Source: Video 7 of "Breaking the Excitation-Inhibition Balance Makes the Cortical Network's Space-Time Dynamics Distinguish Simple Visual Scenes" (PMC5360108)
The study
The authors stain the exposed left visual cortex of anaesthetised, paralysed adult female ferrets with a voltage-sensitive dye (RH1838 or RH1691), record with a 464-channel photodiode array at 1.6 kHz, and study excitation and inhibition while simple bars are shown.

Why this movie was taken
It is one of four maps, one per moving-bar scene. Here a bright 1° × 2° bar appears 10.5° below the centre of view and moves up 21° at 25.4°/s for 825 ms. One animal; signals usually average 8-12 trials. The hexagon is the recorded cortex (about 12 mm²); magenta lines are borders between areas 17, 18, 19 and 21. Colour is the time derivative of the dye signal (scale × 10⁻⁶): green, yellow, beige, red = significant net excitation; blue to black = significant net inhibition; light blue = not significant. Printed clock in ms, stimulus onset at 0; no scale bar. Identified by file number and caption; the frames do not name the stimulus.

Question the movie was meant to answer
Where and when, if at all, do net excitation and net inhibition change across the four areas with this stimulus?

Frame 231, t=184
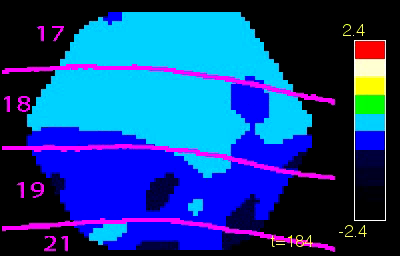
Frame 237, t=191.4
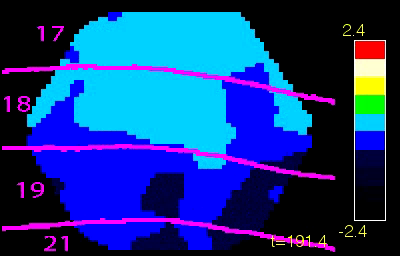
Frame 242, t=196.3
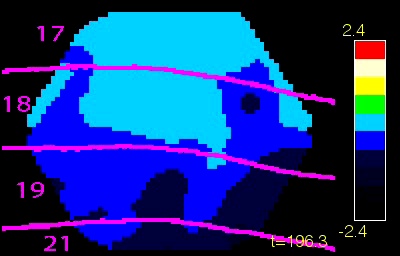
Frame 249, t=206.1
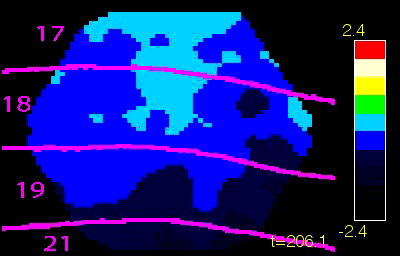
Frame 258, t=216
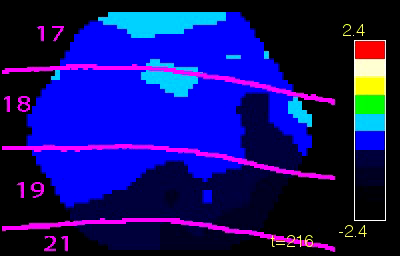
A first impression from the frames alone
First-cycle net inhibition runs against the feedforward order: 19/21 first, then 18, then most of 17. Frames: falling sites appear in 19 at about 142 ms and fill much of 19/21 by 174 ms, while 17 and 18 are still rising or flat. The decline then enters 18 (184 ms) and reaches most of 17 by 216 ms. Excitation began in 18, so the two signs have different origins. Knowledge: 19/21 send feedback to 17/18 and the thalamus drives 17/18 strongly. Inference: feedback onto local inhibitory neurons, or withdrawal of feedback excitation, could end the depolarization. A fixed local lag of about 30 ms after each area's rise predicts a similar order.

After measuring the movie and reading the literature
Higher visual areas cross into decline first
In one ferret recording the decline after the first visual response is flagged in higher visual areas 19 and 21 about 25-50 ms before areas 18 and 17, but excitation had already peaked in that same order, part of the lead is a lower signal level in 19/21, the offset-free lead over area 18 is only about 5-15 ms (4 of 4 movies), and the paper's own figure shows the sequence.

What cannot be tested comes first: no silencing, conductance or blank recording is supplied, and the animals behind the other movies are not named. Cause is therefore open, and the counts below are movies, not animals.

In the pixels the order is there. Half of area 19 is flagged as net inhibition at 156 ms, area 21 at 173, area 18 at 198 and area 17 at 208. It is not one advancing front, since both sides of 18 fall before its middle. Nor is it the first inhibition shown: at 1-48 ms, too early for retinal drive, net inhibition covers all of 21 and most of 19.

The title overreaches. Excitation begins in 18 at 77 ms, but reaches 17 (107 ms) only after 19 and 21 (80-82 ms), and it peaks at 95 ms in 19/21, 109 in 18 and 129 in 17. The decline follows the order of those peaks. The median gap from end of excitation to start of decline is 44-49 ms in all four areas. Single sites do not obey a strict lag, so this is not complete.

Size is the second problem. Areas 19/21 ride on a lower signal level. For area 19, gain and level alone move the threshold crossing by 31 of 39 ms, and timing alone by 12. Against that reading, the same model overshoots area 21, and subtracting the early level leaves area 19 with a 22-ms lead while area 21's shrinks to 2. The split is uncertain. A measure insensitive to level, the half-fall, puts 19/21 ahead of 18 by 5-15 ms in 4 of 4 movies. The full order 19/21, 18, 17 is clear only in this one; in Movie 5, 17 precedes 18 and the deeper decline reaches 19 last. At matched end of excitation the lead reverses in two of the other three.

The paper prints the sequence in Figure 4 at 150.7 and 195.7 ms, and Figure 8 places 19/21 among the earliest for inhibition. Its text calls the switch almost simultaneous in 5 of 8 animals and gives a mean delay of -4.30 ms as not different from zero; those numbers give t = -2.08, a hint only, because conditions share animals. The nearest other paper opened saw later declines reach minimum together in four areas.

Feedback as cause is not supported: derivative signals cannot tell inhibition from lost excitation, and order is not cause. I judge this a real sequence already plotted, explained mainly by earlier peaks and a lower level in 19/21.

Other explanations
1. Feedback from 19/21 onto inhibitory cells of 17/18, or withdrawal of feedback excitation (about 0.1 as main cause). For: 19/21 leads 18 in 4 of 4 movies; NEX runs from 19/21 to 17/18 (7/8 animals in the paper); the edges of 18 touching 19 fall early on left and right. Against: no border-parallel front; excitation already peaked in that order; order cannot show cause; dV/dt cannot separate less inward from more outward current. Not testable here.
2. Strict fixed local lag (about 0.1 alone). For: equal median gaps. Against: slope of onset on NEX end 0.70, R2 0.45; 28-ms residual area term in this movie.
3. Heartbeat-locked or drift residue as sole source of the order (about 0.15; likely part of the offset). For: stimulus locked to the electrocardiogram; NINH at -1 to 1 ms strongest in 21/19; 3.1-3.4 Hz power in all areas. Against: later NEX follows the bar, so the rhythm may be evoked; the small lead is in movies without the early NINH; heart rate is not given.
4. Bar motion prolongs 17/18 excitation (part of the best account): in Movie 5 the retinotopic side of 17/18 stays excited while the rest falls. Untested here.

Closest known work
PMC5360108 (opened, source): plots the sequence (Fig 4) and NINH phase (Fig 8); differs in calling the switch almost simultaneous and not drawing out the order.
PMC3691547 (opened by search terms; Harvey and Roland 2013): nearest other paper. Same areas and single-bar conditions; excitation runs from 19/21 to 17/18; a later dV/dt decrease starts at the four retinotopic zones and reaches minimum almost simultaneously in all four areas at 473 ms. Differs: two-bar scene, late time.
Left as new after both: only a measured 5-15 ms offset-free lead of 19/21 over 18 (4 of 4 movies, possibly one animal).
PMC2441438 (not opened; abstract): dye and firing in 17/18 to short stimuli. PMC7574738 (not opened; abstract): feedback anatomy to ferret area 18.

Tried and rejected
A single front moving up from the 18/19 border: rejected, middle 18 falls last. Fixed local lag as full account: rejected at site level. Pure offset as full account: rejected, worse fit, overshoots area 21, leaves area 19 a 22-ms lead. Pixelwise prediction from the early level: failed within areas. Display faults: few near-identical frames and no splice seen; the sharp start at 0 ms looks like masked pre-stimulus time. Dark overflow inside red peaks of Movie 6 corrupts some site values. Area 21 has few blocks (134). Not run: bootstrap or window test of the trace fit, and single-photodiode statistics (maps are quantised, filtered and averaged).

